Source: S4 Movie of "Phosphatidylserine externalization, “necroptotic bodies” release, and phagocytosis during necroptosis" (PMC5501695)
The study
The authors induce regulated cell death in cultured cell lines and macrophages, with or without inhibitors, and follow phosphatidylserine exposure and membrane permeability by flow cytometry and live imaging.

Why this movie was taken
It is the inhibitor condition in a set of U937 movies (untreated, TS, TSZ, TSZ + Nec-1s). U937 human myelomonocytic cells receive TNFα, a SMAC mimetic and the pan-caspase inhibitor zVAD (TSZ, a necroptosis stimulus), with the RIPK1 inhibitor Nec-1s; the methods give its addition as 30 minutes before TNFα and SMAC mimetic. Annexin V-FITC (green) binds phosphatidylserine accessible to it; propidium iodide (PI, red) is a cell-impermeant dye that stains nucleic acids when it can enter. Single panel; cell outlines are also faintly visible. EVOS FL Auto microscope, one picture every 15 min according to the caption; the file may repeat frames. No clock or scale bar is seen in the two frames checked, and total duration is not stated. The condition is taken from the caption and file order; no label in those frames confirms it.

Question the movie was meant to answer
With the RIPK1 inhibitor present, do cells become annexin V- or PI-positive over time, how many, and with what timing of the two signals in single cells?

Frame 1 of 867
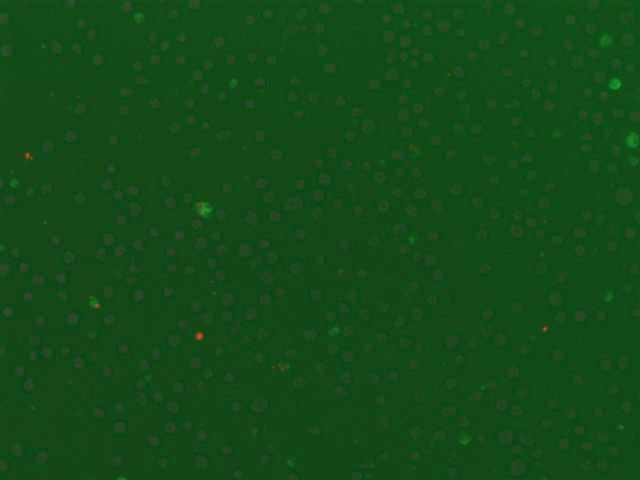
U937 cells are myelomonocytic cells that normally grow in suspension, and they keep phosphatidylserine on the inner leaflet of the plasma membrane with ATP-driven flippases. From other work, TNFα engages TNFR1, the SMAC mimetic depletes cIAPs, and zVAD blocks caspase-8, so RIPK1 can activate RIPK3. RIPK3 then phosphorylates MLKL, which moves to the plasma membrane and breaches it. Nec-1s inhibits RIPK1's kinase activity at the top of this route, so the experiment asks whether the membrane now keeps both its lipid asymmetry and its barrier. Annexin V reports accessible phosphatidylserine, and PI reports loss of the barrier.

At the start, most of the several hundred cells are round, separate and negative for both probes, so their membranes appear intact. A small minority bind annexin V, a few brightly over a whole cell body without obvious PI, consistent with phosphatidylserine exposure before permeabilization. A handful of PI-positive bodies are compact or fragmented, some with annexin V alongside, and look like dead cells or debris. These are probably background death from culture and handling, since they are present from the outset, though one frame cannot date them. This is the baseline against which new positives must be counted.

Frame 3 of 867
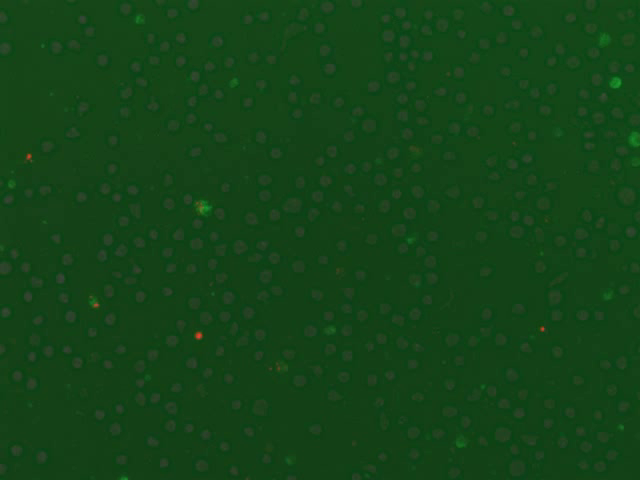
The U937 cells are holding their membranes closed and their phosphatidylserine inside. The bright annexin V-positive cells and compact PI-positive bodies are the same ones as at the start, and I can find no previously negative cell that has convincingly gained either signal. The whole-cell annexin V-positive cells have also not become clearly PI-positive, so exposure is not being followed at once by loss of the barrier. The mixed annexin V and PI cluster keeps its form, which fits old cell remains better than a cell dying now.

The unlabelled cells do change: neighbours shift by different small amounts, and a few outlines become more angular or elongated. The shape changes suggest a working cortex, while the shifts could be passive drift of loosely settled cells. At least one new picture has therefore been taken, but this is too early to credit Nec-1s, since in other work TSZ-driven necroptosis usually takes hours.

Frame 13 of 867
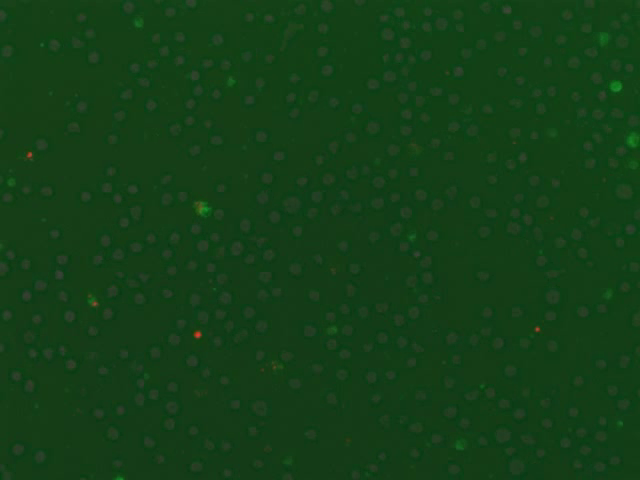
The U937 population is still keeping phosphatidylserine inside and PI out: I find no previously negative cell that has clearly become positive for either probe. At least two new pictures fall in this interval, so by the caption's spacing about 30 minutes or more have passed. The brightest annexin V-positive cell has become rounder over that time but remains PI-negative, so its membrane can expose phosphatidylserine for a while without admitting the dye. Since it was positive from the start, this says nothing about the order of events under TSZ. The PI-positive bodies persist with little change, as expected of remains.

The unlabelled cells continue to shift individually, and a spindle-shaped one becomes shorter, so their cortex is probably still being remodelled. Two closely apposed, flattened cells round up and separate, perhaps sisters finishing division, though passive drift could also part them. This fits RIPK1 inhibition, but also the lag before necroptosis.

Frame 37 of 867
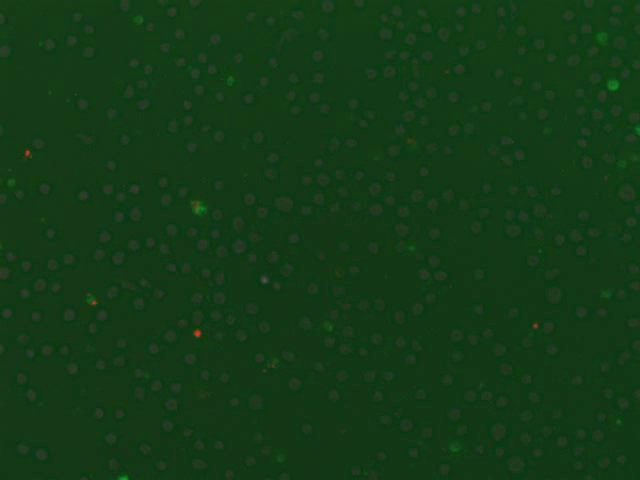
The U937 cells are still holding both membrane properties: over several new pictures, probably more than an hour, I can follow no negative cell into clear annexin V or PI positivity. The brightest annexin V-positive cell remains round and PI-negative, so its exposed phosphatidylserine still coexists with a barrier to the dye. A second bright annexin V-positive cell is drifting out of view, which would lower a count without meaning that it restored its lipid asymmetry. The PI-positive remains stay compact and largely unchanged.

Unlabelled cells keep changing places relative to their neighbours, and a few are thin or elongated, consistent with continued cortical activity. One compact cell now stands out in transmitted light without clear annexin V or PI signal. It may be rounding up for division or lifting out of focus, and this alone does not indicate death. Longer survival fits a RIPK1 block, but the usual necroptotic lag may not have passed.

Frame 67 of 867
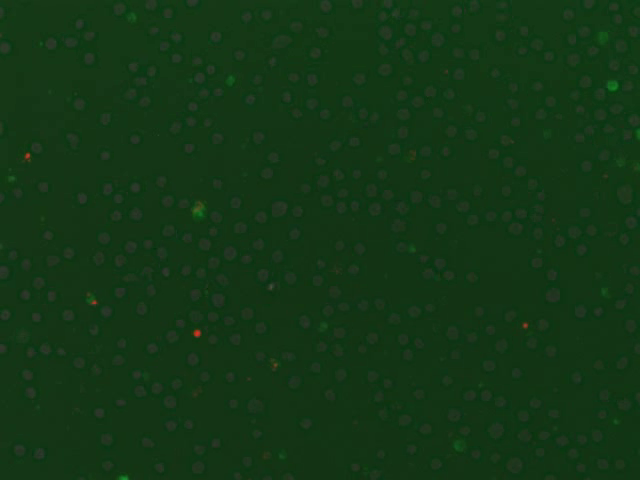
The U937 population continues to keep phosphatidylserine inside and PI out. At least an hour more has probably passed, yet I can follow no negative cell into clear, whole-cell positivity for either probe. A very faint annexin V signal has appeared over one body near the field's margin, and some small remains show slightly more PI, but both are too weak to count as new deaths. One PI-positive body slides past its neighbours without changing form, so it is probably loose debris.

The brightest annexin V-positive cell still excludes PI, which extends the time its exposed phosphatidylserine has coexisted with a closed barrier. The second one noted as leaving is still at the edge of view. The compact cell lost its strong transmitted-light contrast without gaining PI, favouring a passing change of shape or focus over lysis, though a similar body now lies nearby. Continued survival fits RIPK1 inhibition, but only TSZ alone can show that necroptosis would have begun by now.

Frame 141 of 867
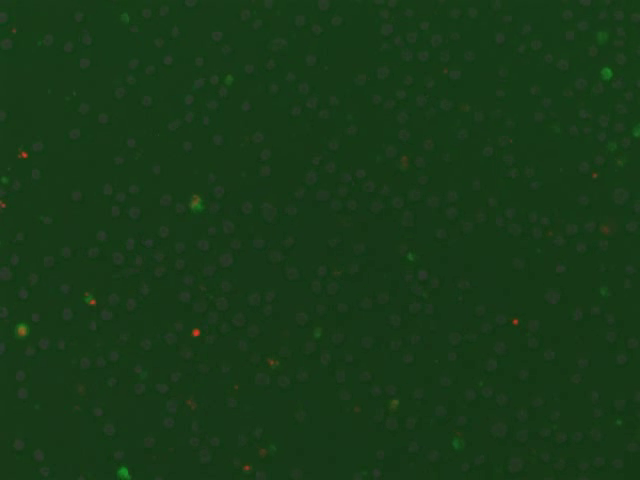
One U937 cell has now lost both membrane properties, while most of the population still keeps phosphatidylserine inside and PI out. The faint annexin V-positive body near the margin that I did not count earlier was the start of this change, in a slightly enlarged cell. In the very next picture, about 15 minutes by the caption, annexin V strengthened and PI appeared in its centre together. Both then brightened until an annexin V rim surrounded a PI-stained core, probably the nucleus. Exposure was therefore detectable before dye entry, but only by about one picture, and a change of focus could exaggerate the gradual brightening.

This could be incompletely blocked necroptosis or background death; a lead this short does not distinguish them. Near the opposite margin, a dim crescent-like body gained PI in place with little annexin V, so drift does not explain it and its order is not annexin V first; it may be old remains coming into focus. Other weak PI bodies at the edges could have drifted in. The brightest annexin V-positive cell still excludes PI. Sparse, unsynchronized death still fits substantial protection by RIPK1 inhibition.

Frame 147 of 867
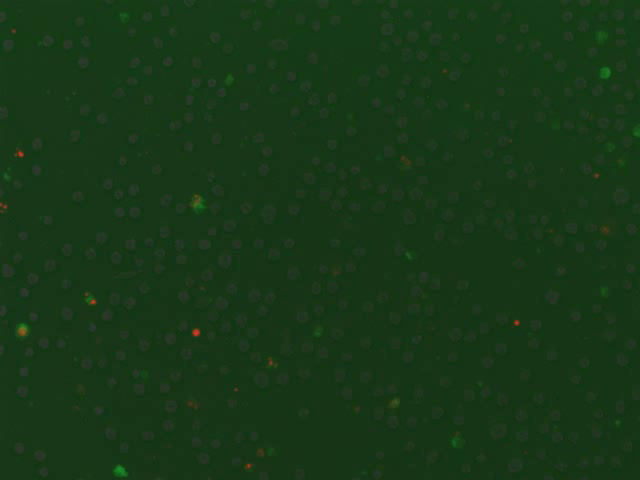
The U937 population has not visibly moved further towards death over this short interval, probably one or two new pictures. I can follow no unlabelled cell into clear, whole-cell annexin V or PI positivity.

The cell that recently died near the margin keeps its annexin V rim around a PI-stained core. Its permeabilized membrane has therefore not dispersed, and its nucleic acid, probably still in the nucleus, remains in place. Its neighbours stay negative, so this death shows no sign of spreading locally.

The brightly annexin V-positive cells still lack obvious PI, extending the time that exposed phosphatidylserine coexists with a barrier to the dye. One weak PI body among unlabelled cells is slightly more distinct, but this is too small to separate from focus or drift, so I do not count it. Continued sparse death remains compatible with RIPK1 inhibition holding back necroptosis, without showing what killed the one cell.

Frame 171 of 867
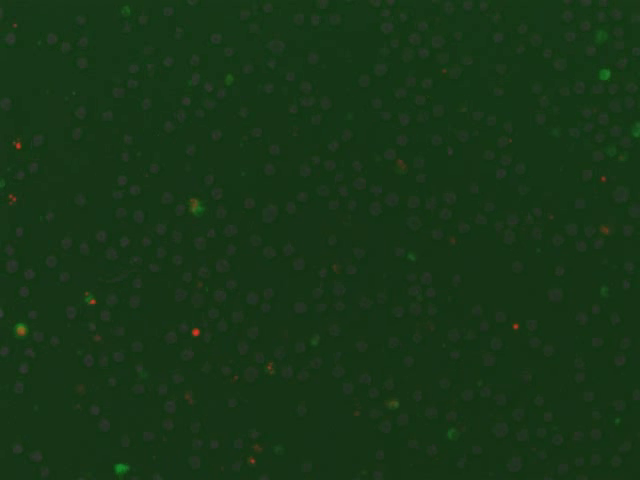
The U937 population is still keeping phosphatidylserine inside and PI out. Over several new pictures, probably more than an hour, I can follow no unlabelled cell into clear, whole-cell positivity for either probe. The death near the margin has therefore not been followed by a wave of others, as would be expected if the RIPK1 block were failing broadly.

That dead cell keeps its annexin V rim and PI-stained core, so it has neither broken up nor lost its stained nucleic acid. The brightest annexin V-positive cell still excludes PI.

A PI-positive cluster of small bodies moves further into view at the margin while a weakly annexin V-positive body nearby drifts out. The cluster was already fragmented and stained, so it adds to the count without being a new death. A few faint PI spots among the unlabelled cells are too weak to separate from drifting debris. Unlabelled neighbours keep rearranging without gaining signal, through drift or their own movement.

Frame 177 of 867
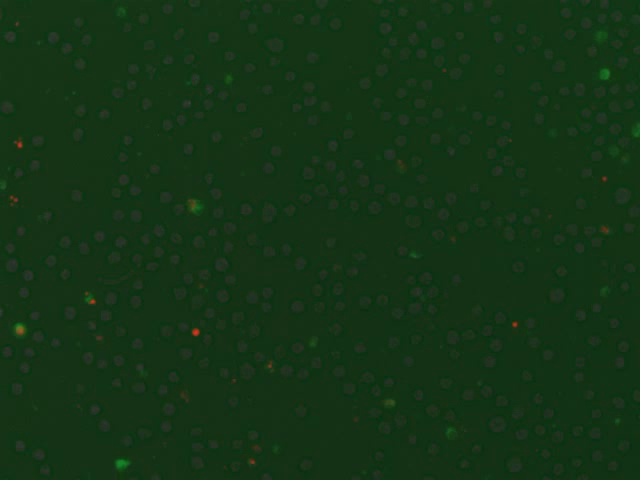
The U937 population keeps its phosphatidylserine inside and PI out over this short interval, probably one or two new pictures. I can follow no unlabelled cell into clear annexin V or PI positivity, so the single death near the margin remains isolated.

That dead cell still has its annexin V rim and PI-stained core, and the brightest annexin V-positive cell still excludes PI. The fragmented PI-positive clusters at the margin keep their arrangement while shifting slightly inward, as loose remains would. A weakly annexin V-positive body beside them also comes further into view, so it should not be counted as newly exposing phosphatidylserine. Several weak signals are a little dimmer, but this looks more like focus than membranes regaining asymmetry or resealing.

The unlabelled cells shift by different small amounts and stay mostly round. Their persistence is what RIPK1 inhibition predicts, but this interval adds little new evidence for it.

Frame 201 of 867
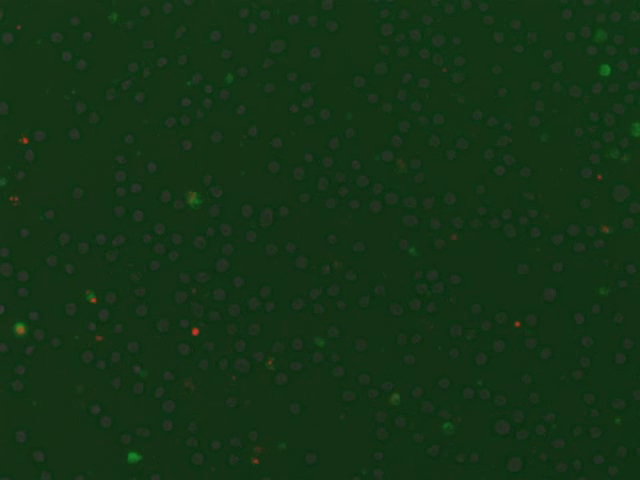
The U937 population still keeps phosphatidylserine inside and PI out. Over several new pictures, probably more than an hour, I can follow no unlabelled cell into clear, whole-cell annexin V or PI positivity. Each added interval without a wave of death is what RIPK1 inhibition predicts, although only TSZ alone can show how many of these cells would otherwise have died.

The earlier death near the margin keeps its annexin V rim and PI-stained core, so the permeabilized cell remains in place rather than breaking up, and its neighbours stay negative. The brightest annexin V-positive cell still excludes PI.

Another strongly annexin V-positive, angular cell without obvious PI moves about one cell diameter, mostly late in the interval, while some neighbours barely shift. This could be residual motility or loose attachment, so movement alone does not show that it is alive. Small PI-positive clusters change arrangement slightly, as loose remains would.

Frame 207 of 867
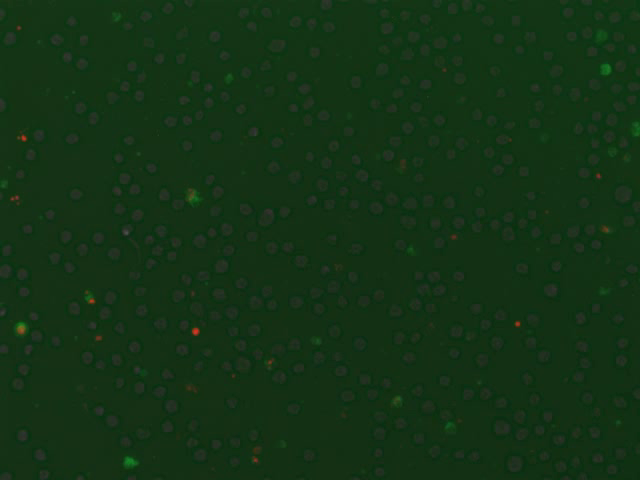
The U937 population still keeps phosphatidylserine inside and PI out: I can follow no unlabelled cell into clear, whole-cell positivity over this short interval, probably one or two new pictures. The death near the margin stays isolated, with its annexin V rim and PI-stained core intact, and the brightest annexin V-positive cell still excludes PI.

One unlabelled cell now carries a small spot of strong transmitted-light contrast, with a thin, curved strand beside it several cell diameters long. Neither spot nor strand clearly binds annexin V or takes up PI, so this is not evidence of membrane failure. The strand could be a trailing process on a motile cell, but a drifting fibre is at least as likely.

The angular annexin V-positive cell has shifted again and become slightly more compact, still without obvious PI. Its neighbours rearrange by small amounts, and the PI-positive remains keep their general form. Survival remains compatible with RIPK1 inhibition, with little new evidence added.

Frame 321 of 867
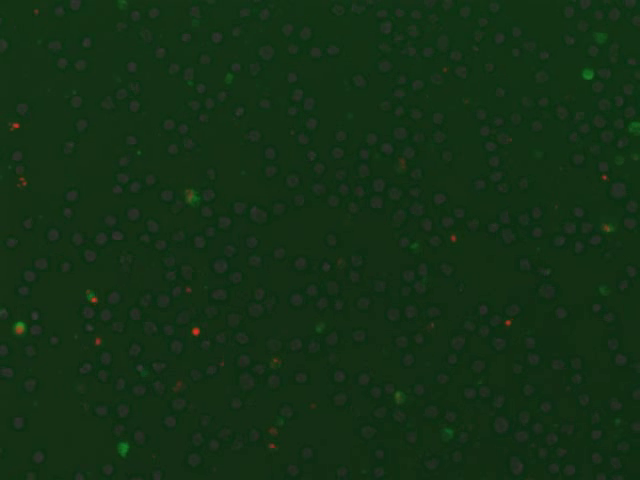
The U937 population still keeps phosphatidylserine inside and PI out through what is probably nearly six more hours. I can follow no unlabelled cell into clear, whole-cell positivity for either probe, so a RIPK1 block looks more likely, though the comparison with TSZ alone is still needed.

Probe-negative does not always mean intact, however. Late in the interval at least one unlabelled cell is replaced by a loose cluster of small bodies that bind little annexin V and take up no PI. This looks like apoptosis-like fragmentation, which in other work monocytes do readily (PMC4490561), though zVAD should oppose it.

Unlabelled cells rearrange widely while the brightest compact PI-positive body and the dead cell near the margin hardly move. That favours active motility over bulk drift, although dead remains may simply adhere better. The spot and curved strand seen earlier are gone.

The brightest annexin V-positive cell stays put at first, then shifts over a cell diameter, still without PI. Two small, already PI-positive bodies brighten without clear annexin V. They are smaller than intact cells, so continued dye binding to remains or a focus change is likelier than new deaths.

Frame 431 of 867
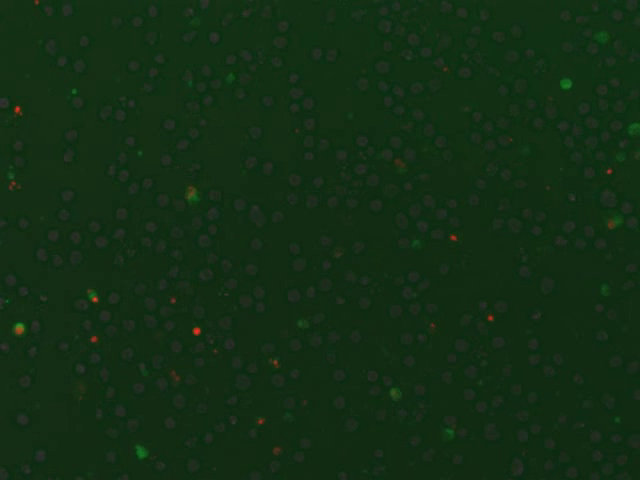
U937 cells are now breaking up without either probe reporting it. Several unlabelled round cells become clusters of small, annexin V- and PI-negative bodies; two neighbours in one group do so in turn within a few hours. This resembles the disassembly of apoptotic monocytes into membrane-bound fragments (PMC4490561), so some caspase activity may be escaping zVAD, although other fragmentation is possible. In the companion TS movie, without zVAD, similar clusters appear hours earlier. Annexin V would be expected on apoptotic fragments, so it may be reporting poorly on small bodies here.

By these probes, most cells still keep phosphatidylserine inside and PI out after probably five to six more hours, and I can follow none into clear, whole-cell positivity. At the same frame the TSZ movie without Nec-1s already has dozens of new double-positive cells, which supports a RIPK1 block of lytic death.

A body already carrying both signals near the margin gains a broader annexin V-positive area, perhaps its membrane spreading or an adjoining body. The brightest annexin V-positive cell travels about two cell diameters without PI. Loose PI-positive bodies also move, which weakens my earlier inference of active motility.

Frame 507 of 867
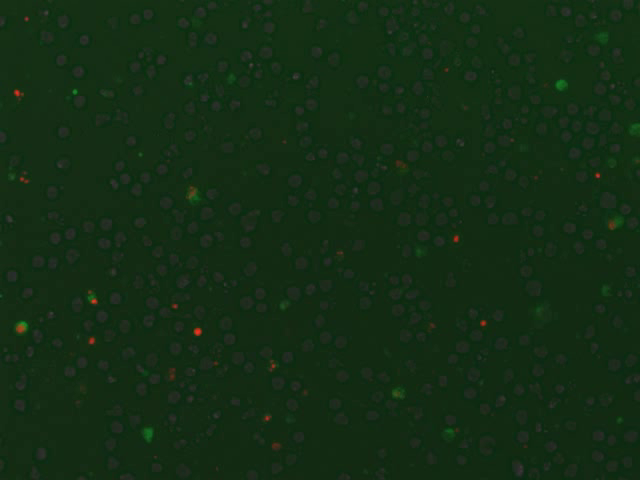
More U937 cells break into clusters of small, probe-negative bodies, while the remaining round cells still keep phosphatidylserine inside and PI out, after what is probably three to four more hours. Fragmentation is therefore the commoner visible change in this interval, and the two probes largely miss it.

The one candidate for a change they do report is a broad, faint annexin V signal near an enlarged unlabelled cell. It appears over roughly the last hour of the interval, is wider than most neighbours and carries no obvious PI. This could be a swelling cell beginning to expose phosphatidylserine, but an already positive cell drifting in above the focal plane would look similarly diffuse, so I count it only provisionally. If it is exposure, PI should follow or the annexin V signal should sharpen.

The dead cell near the margin keeps its annexin V rim while its core becomes somewhat more strongly PI-stained, consistent with dye still binding nucleic acid, or with focus. The brightest annexin V-positive cell still excludes PI. The angular one moves about two cell diameters and becomes wedge-shaped, also without PI. Scarce probe-positive death still fits RIPK1 inhibition.

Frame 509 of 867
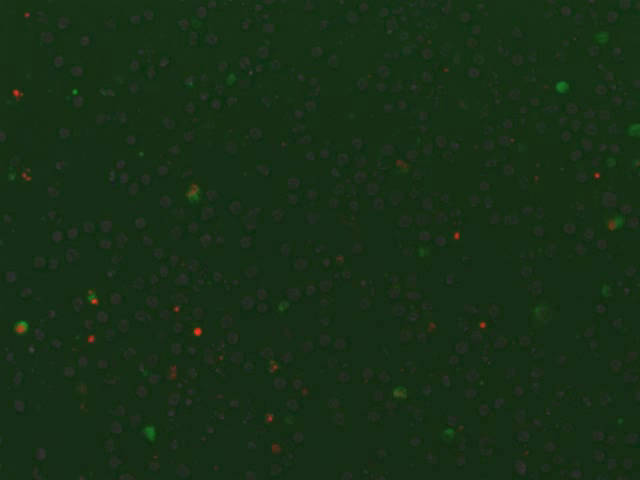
Most U937 cells still keep phosphatidylserine inside and PI out over this very short interval, probably one new picture, and I can follow no unlabelled cell into clear, whole-cell positivity for either probe.

The provisional candidate keeps its broad, faint annexin V signal, now a slightly more defined disc with one brighter side, so it was not a one-picture flicker. It still lacks convincing PI. A swollen cell exposing phosphatidylserine unevenly could look like this, but so could an already positive cell above the focal plane. The signal has not sharpened enough to decide, and the absence of PI after so short a wait does not argue against exposure.

The dead cell near the margin and the brightest annexin V-positive cell are essentially unchanged. A few tiny PI spots become more visible, but they are much smaller than cells and probably debris. Many unlabelled outlines fade together, which fits focus or contrast rather than lysis.

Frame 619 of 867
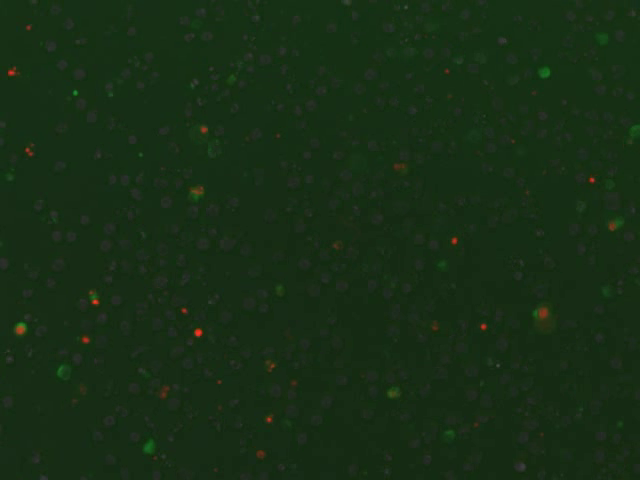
A second U937 cell has now clearly lost both membrane properties, which settles the provisional candidate: it was dying, not merely a positive cell drifting above focus. PI appeared weakly within its broad annexin V haze one to two hours after the haze was first detectable, then concentrated into a core, probably the nucleus, while annexin V brightened at one edge. The surrounding haze fits a swollen cell body, though defocus would also broaden it.

Another body shows the opposite detectable order. Its PI core came up first, and a broad, faint annexin V halo followed about an hour later, so its barrier may have failed before much phosphatidylserine was accessible outside; a weak or defocused annexin V signal could also have been missed. In the last two hours or so, an enlarged unlabelled cell gained annexin V in place, first as haze and then as a ring, without obvious PI. This is new exposure, not a cell settling into view.

Probe-negative cells continue to fragment among the intact ones, and the brightest annexin V-positive cell still excludes PI. Death is slightly more frequent, perhaps through incomplete RIPK1 block, leaking apoptosis or culture stress, but there is no wave.

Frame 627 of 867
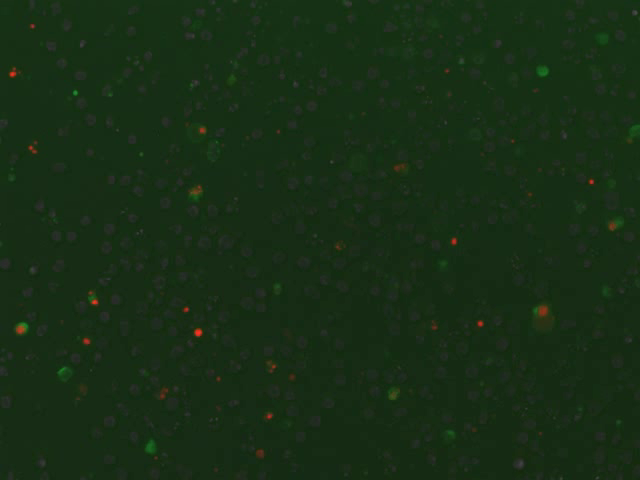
The two most recently permeabilized U937 cells are holding their form, and no further cell has clearly lost its barrier over what is probably one or two new pictures. In the larger one, the PI-stained core sits at one side of a broad, faint body that now has a slightly clearer edge and carries weak annexin V and PI signal. This fits a ballooned cell with its nucleus pushed aside and PI perhaps binding cytoplasmic RNA, although out-of-focus light could contribute. The other has a similar off-centre core beside a faint annexin V disc.

The late annexin V ring persists, brighter along one edge and without obvious PI, so exposure there has now lasted about two hours without detectable dye entry. An annexin V-positive cell at the field's margin now has a small PI spot beside it, but this could be adjoining debris, so I do not count it. Most cells stay negative, with no wave following the recent deaths.

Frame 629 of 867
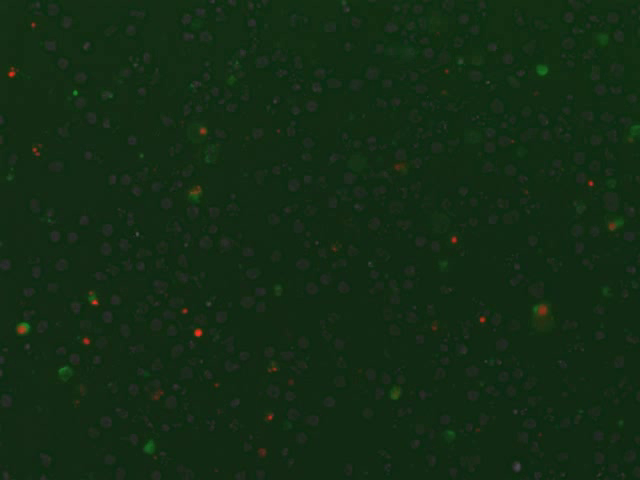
No further U937 cell has clearly lost its barrier over what is probably one new picture, but one may be starting to expose phosphatidylserine. A broad, very faint annexin V disc without obvious PI appears close to a compact PI-positive body, where I saw no such signal before. It resembles the early haze of the cell that later ballooned and took up PI, so it could be a swollen cell beginning to die. A positive cell drifting above focus, or the darker background in this picture, could also reveal it, so I count it only provisionally.

The two recently permeabilized cells keep their off-centre PI-stained cores, so nucleic acid remains in place. The late annexin V ring is more angular and uneven but still lacks clear PI. The PI spot beside the annexin V-positive cell at the margin has faded, which supports leaving it uncounted. Most cells stay negative, consistent with sustained RIPK1 inhibition.

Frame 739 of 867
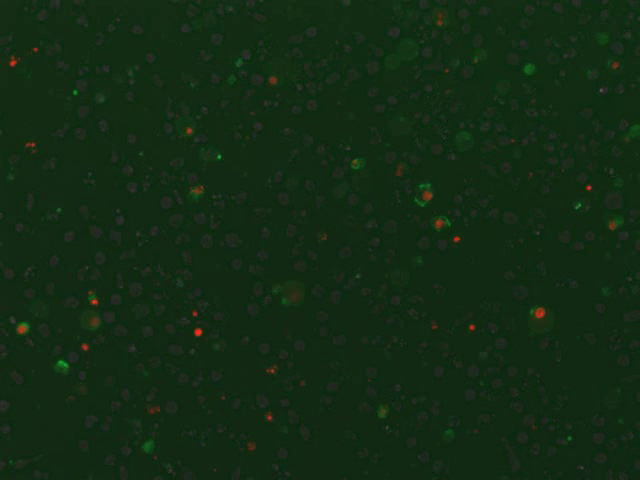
Probe-positive deaths are becoming more frequent among the U937 cells. The provisional candidate beside the compact PI-positive body was dying, and a close neighbour followed the same course. Each first showed a broad annexin V haze, then took up weak, diffuse PI that condensed into a core, probably the nucleus. In the candidate the haze led PI by nearly two hours; in its neighbour by less than an hour. Later, annexin V sharpened into patchy rims, as if the ballooned membrane had collapsed or settled into focus. The paired timing suggests shared history or chance more than spread.

At least four other bodies elsewhere have gained PI with an annexin V halo, some swollen, while several broad annexin V discs still lack PI and may be earlier in the process. The brightest annexin V-positive cell still excludes PI.

Among the probe-negative cells, clusters of small fragments are now common, so the population is less intact than the probes suggest. This weakens my earlier reading of sustained protection. Swelling fits lytic death, perhaps necroptosis escaping as Nec-1s activity declines, while fragmentation looks more like apoptosis escaping zVAD; culture stress remains possible for both.

